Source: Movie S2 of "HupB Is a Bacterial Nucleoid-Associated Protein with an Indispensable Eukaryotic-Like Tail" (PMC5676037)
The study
The authors examine how HupB, a mycobacterial relative of the bacterial DNA-binding protein HU with an extra C-terminal domain, is placed in living Mycobacterium smegmatis (rod-shaped bacteria that grow at their tips), and what that domain does. They use fluorescent fusions, single-molecule tracking and chromosome-wide binding maps.

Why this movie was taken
It belongs to the time-lapse description of full-length HupB during growth. The strain makes HupB fused to EGFP from its native promoter at its own chromosomal locus; no drug treatment is mentioned. Early log-phase cells were filmed in liquid medium in an ONIX microfluidic system with a 100x oil objective. Green is HupB-EGFP, which the authors use to mark HupB-DNA complexes; the grey image, apparently transmitted light, shows the cell outline. Single panel. One image every 5 min, printed clock 0 to 220 min. Scale bar 2 µm. Any red arrows are annotations added by the authors, not signal.

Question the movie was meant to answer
How is the HupB-EGFP signal arranged inside the cell, and does its arrangement change over time?

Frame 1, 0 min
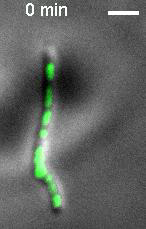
These mycobacteria pack a single circular chromosome into a nucleoid with help from HupB, an HU-like protein whose N-terminal domain binds DNA and whose lysine-rich, basic C-terminal tail adds further DNA contacts. M. smegmatis elongates by inserting new wall at its poles, the old pole usually faster (PMC10928101). Related work shows that it copies and separates its chromosome while growing, then splits at a septum, often with daughters staying attached at an angle. Because HupB-EGFP comes from the native locus, its signal should report roughly normal amounts of protein and where it sits on DNA. The movie asks whether that DNA-bound pool stays fixed or is remodelled as the chromosome replicates and segregates.

At the start, HupB is not spread evenly through the cytoplasm: it forms a row of beads and short rods along the cell axis, with dim gaps between, as expected for protein concentrated on compacted DNA. The tip beyond the uppermost bead lacks signal, so the nucleoid stops short of that pole. The chain spans about 9.7 µm, long for one cell, and bends sharply beside its largest, brightest HupB mass, so it is probably two or more attached cells. That mass could be dense or recently duplicated DNA, or nucleoids overlapping at a junction; without a septum marker, one frame cannot decide.

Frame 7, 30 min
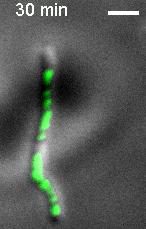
HupB-bound DNA is being remodelled within minutes while keeping its beaded order along the cell axis. The large HupB mass extends a lobe around the bend by 5–10 min. A gap then separates this lobe from the HupB in the lower arm, but by 30 min a thinner chain of beads spans it. In that arm, beads merge into a short rod and break up again; the uppermost bead also lengthens, splits and recompacts. This probably reflects shifting nucleoid compaction and DNA movement, perhaps with HupB exchanging between sites. The still images cannot separate these, and individual beads cannot be tracked reliably.

The gap above the large mass persists and widens from roughly 0.5 to 0.8 µm, so it more plausibly separates two nucleoids, perhaps two cells. Because HupB signal continues around the bend, my earlier idea of a cell junction there looks weaker. The lower tip advances about 0.5 µm while the opposite pole barely moves, and the gap between them shifts roughly half as far. Both halves therefore appear to lengthen slightly, though a small drift of the scene accounts for part of the movement, so faster growth at one pole cannot be claimed.

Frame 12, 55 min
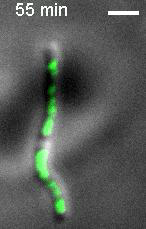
HupB-bound DNA keeps rearranging locally while its larger domains hold their places. In the lower arm, the beads fuse into a nearly continuous strand at 35 min, separate by 40 min, merge again by 50 min and are partly separate at 55 min. Such reversals suggest fluctuating local compaction, with HupB perhaps redistributing on the DNA, rather than one-way segregation. The large mass stays intact but loses its broad link to the lobe beyond the bend, leaving only a narrow connection.

The upper domain stretches from about 4.7 to 5.1 µm, as its outermost HupB moves toward the pole and the space behind it widens. The domain was already this long at 25 min, just before its polar bead recompacted, so most of the stretch is a rebound of that bead rather than new length. The 0.8 µm gap above the large mass persists, supporting separate nucleoids, although no septum is visible. The gap and upper pole shift together by about 0.3 µm while the lower tip stays put, so the half below the gap lengthens by a similar amount, as slow growth would produce.

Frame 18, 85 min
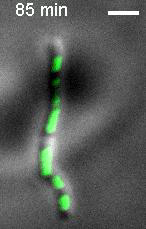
HupB-bound DNA in the lower arm is gathering into compact, separate clusters. The thin strand past the bend shortens and brightens; a gap separates it from the terminal cluster by 70 min and stays open through 85 min. Its link to the large mass nearly parts at 60 min, refills by 70–75 min and thins again from 80 min, so this break is reversible. Local DNA condensation, with HupB concentrating alongside it, probably explains this better than bulk synthesis of HupB. Chromosome segregation is possible, but without an origin or replisome marker it cannot be shown.

In the upper nucleoid, the cluster beside the 0.8 µm gap lengthens from about 1.3 to 1.6 µm. The weaker beads beyond it join briefly at 70 min, then part at 80–85 min, when a gap of up to about 0.65 µm opens between this inner cluster and the next bead toward the pole. Two frames cannot say whether that gap will last. The large mass pinches at 65 min but does not divide.

The whole chain drifts while its HupB span stays near 10.5 µm, so elongation is too slow over this half hour to explain the new gaps.

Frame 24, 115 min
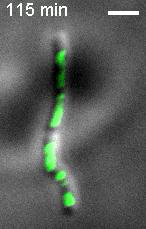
The upper nucleoid is probably resolving into two HupB-bound domains, but not at the first attempt. The gap that had opened beside its inner cluster by 85 min refills with weak HupB at 90–100 min. It reopens at 105 min at the same site, where the authors place their arrow, and stays open at roughly 0.2–0.4 µm through 115 min. The dim HupB beyond it reorganizes toward the polar cluster, joining it by 115 min. The gap lies near the middle of this 5 µm domain, as expected if sister chromosomes are separating before division. However, the polar half is much dimmer, the same site has already opened and closed once, and no septum is visible, so local decompaction or HupB loss there remains possible.

In the lower arm, the terminal cluster compacts and its gap from the next bead widens from about 0.3 to 0.6 µm by 110 min, though faint signal reappears there at 115 min. The large mass pinches at 110 min and closes again. The total HupB span rises only from about 10.6 to 10.7 µm, so these gaps reflect internal rearrangement more than cell elongation.

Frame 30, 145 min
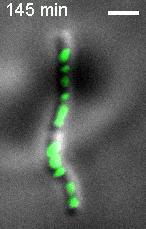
The HupB-bound DNA in the lower arm is separating from the large nucleoid mass, and the break now lies at the bend. At 120 min the mass extends a small lobe beside the bend bead. By 125 min only one bead remains against the mass, and a gap of about 0.4–0.5 µm opens beyond it, where the authors place their arrow. It stays open at about 0.3–0.4 µm through 145 min. Beyond it, the faint HupB patch brightens into a distinct bead near the terminal cluster. DNA pulling apart into two compacted domains would explain this, perhaps through chromosome segregation, although HupB redistribution could contribute. The terminal gap I stressed earlier has largely refilled, so it was not a lasting boundary.

In the upper nucleoid, the gap reopened at 105 min persists and empties further, strengthening the two-domain reading, while the dim polar DNA resolves into separate beads by 130 min. The HupB span has crept up to about 10.9 µm from 9.7 µm at the start, so the cells are elongating, but too slowly to pull the domains apart within minutes. No septum is visible, so division remains unproven.

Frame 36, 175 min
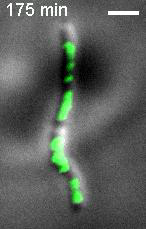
HupB-bound DNA is consolidating within domains while the breaks between them hold. In the upper nucleoid, the bead beside the inner cluster touches and leaves it several times, then fuses fully by 175 min into one 2 µm strand, slightly shorter than the two spanned separately. The polar cluster enlarges from 165 min and extends toward the dim beads. The gap between these halves, open since 105 min, stays near 0.4 µm, which favours a lasting boundary over a fluctuation.

The bend bead likewise merges into the large mass by 165 min, and the two terminal beads join, part at 160 min and rejoin, yet the break at the bend persists. DNA probably compacts within each domain, with HupB following or helping. Total HupB signal also climbs by about 15% after a long plateau, in every domain, so more HupB may be accumulating on DNA, although a change of focus or display could contribute.

The HupB span reaches about 11.1 µm after nearly three hours, and the outer pole of the upper cell keeps moving outward. Elongation is therefore real but slow for a species that roughly doubles in this time in rich medium, and it may help carry separated domains apart. No septum is visible.

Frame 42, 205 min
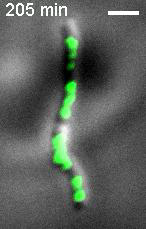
The HupB-bound domains are still flexing internally while the breaks between them hold, so the consolidation I described at 175 min was partly temporary. The inner strand of the upper nucleoid pinches off its outer end at 180 min and rejoins by 185 min. It constricts at the opposite end at 195 min and by 205 min is a knobbly strand of about 2.6 µm, up from 2 µm. The large mass likewise nearly sheds its bend bead at 200 min and takes it back. Local loosening and recompaction of DNA, with HupB still bound, probably explains these reversals.

In the polar half, HupB condenses into a round cluster by 180 min, leaving a weak strand behind it. At 205 min the bead facing the gap is gone and signal extends from the polar cluster, widening the gap to about 0.6 µm. In the same step the inner strand's facing end extends and brightens, so the bead's DNA or HupB may have joined that strand; poleward retraction or local HupB loss are alternatives, and all rest on one 5 min step. The HupB span reaches about 11.4 µm, so slow elongation continues.

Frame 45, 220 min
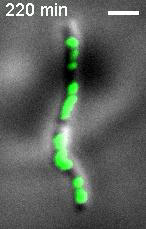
HupB-bound DNA keeps dividing into smaller clusters within domains whose boundaries last. The large mass narrows at its waist by 210 min, almost splits into two lobes at 215 min, and is reconnected by 220 min, though still waisted. The repeated pinching could mark a flexible link between two compacted DNA regions, but it is not completed segregation. The inner strand of the upper nucleoid constricts more steadily, leaving a bead facing the gap and a smooth rod behind it, as it did at 180 min, so this too may reverse.

The wider gap in the upper nucleoid holds at about 0.6–0.7 µm, so it was more than a one-frame fluctuation. A weak HupB bead still borders it, however, and the polar cluster has rounded up again, so steady retraction of DNA toward that pole is not supported.

The bend break persists. The HupB span ends near 11.6 µm, almost 2 µm more than at the start, so the cells have elongated slowly as the domains resolved. Over 220 min, HupB has stayed nucleoid-like and clustered while its local arrangement changed; without a visible septum, division remains unproven.

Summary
HupB binds and compacts the chromosome, so HupB-EGFP from its native locus reports where protein concentrates on DNA. At 0 min, HupB forms a row of beads and rods along the cell axis, brightest in a large mass beside the bend. A gap above this mass widens to about 0.8 µm by 55 min and persists, so there are probably two nucleoids, perhaps in attached cells. Within each, HupB clusters merge, pinch and part over 5–20 min, often reversibly. Two breaks last: one within the upper nucleoid from 105 min, after opening at 80–85 min and refilling, and one at the bend from 125 min. Two main domains thus become four. The authors arrow both breaks, and the legend of their companion agar movie calls arrowed breaks of this kind sister chromosome separation; here that remains unproven. In later work from related strains, HupB beads also split and merge, then separate into two clusters before division (PMC10028186). The HupB span along the axis grows steadily from about 9.7 to 11.6 µm, and the cell outline lengthens similarly, so growth is real but slow. No septum is visible.

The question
HupB-EGFP is arranged as discrete clusters along the nucleoid, and their arrangement changes while the beaded order survives. The movie shows this clearly for one chain: frames at 0 and 55 min show the beads and short rods, 115 min shows the new upper gap, and 175 and 220 min show four domains with fusion and renewed pinching inside them. It answers only partly why this happens. Without independent DNA, origin or septum markers, chromosome segregation, changing compaction and HupB exchange cannot be separated, and still images every 5 min cannot follow individual molecules or reliably track beads.

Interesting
1. Total HupB signal stays level from 15 to 145 min, then rises about 40% by 220 min, unevenly: roughly 75% in the inner strand of the upper nucleoid and 60% in the terminal cluster, but only about 20% in the large mass and the dim polar half. Domains may gain DNA or HupB at different times. Fairly sure of the rise on screen; unsure of the cause, because the mass is near saturation and focus or display could change. Measure unsaturated HupB against a DNA stain.

2. The large mass narrows at its waist and rejoins repeatedly (65, 110, 210–220 min). A flexible link may join two compacted DNA regions. Fairly sure of the pinching; the cause is a guess. Image faster in 3D with labelled origin and terminus, and compare HupB lacking its C-terminal domain.

3. The upper pole keeps a HupB-free cap of about 0.8–1 µm from 0 to 220 min although that pole moves outward, while the opposite cap stays near 0.5 µm. The nucleoid may advance with the growing pole and keep its distance from it; in other work it lies nearer the new pole for most of the cell cycle (PMC6761567). Moderately sure, because the outline is blurred. Combine a membrane stain and pulse-labelled new wall with HupB-EGFP to relate cap length to pole age and growth.

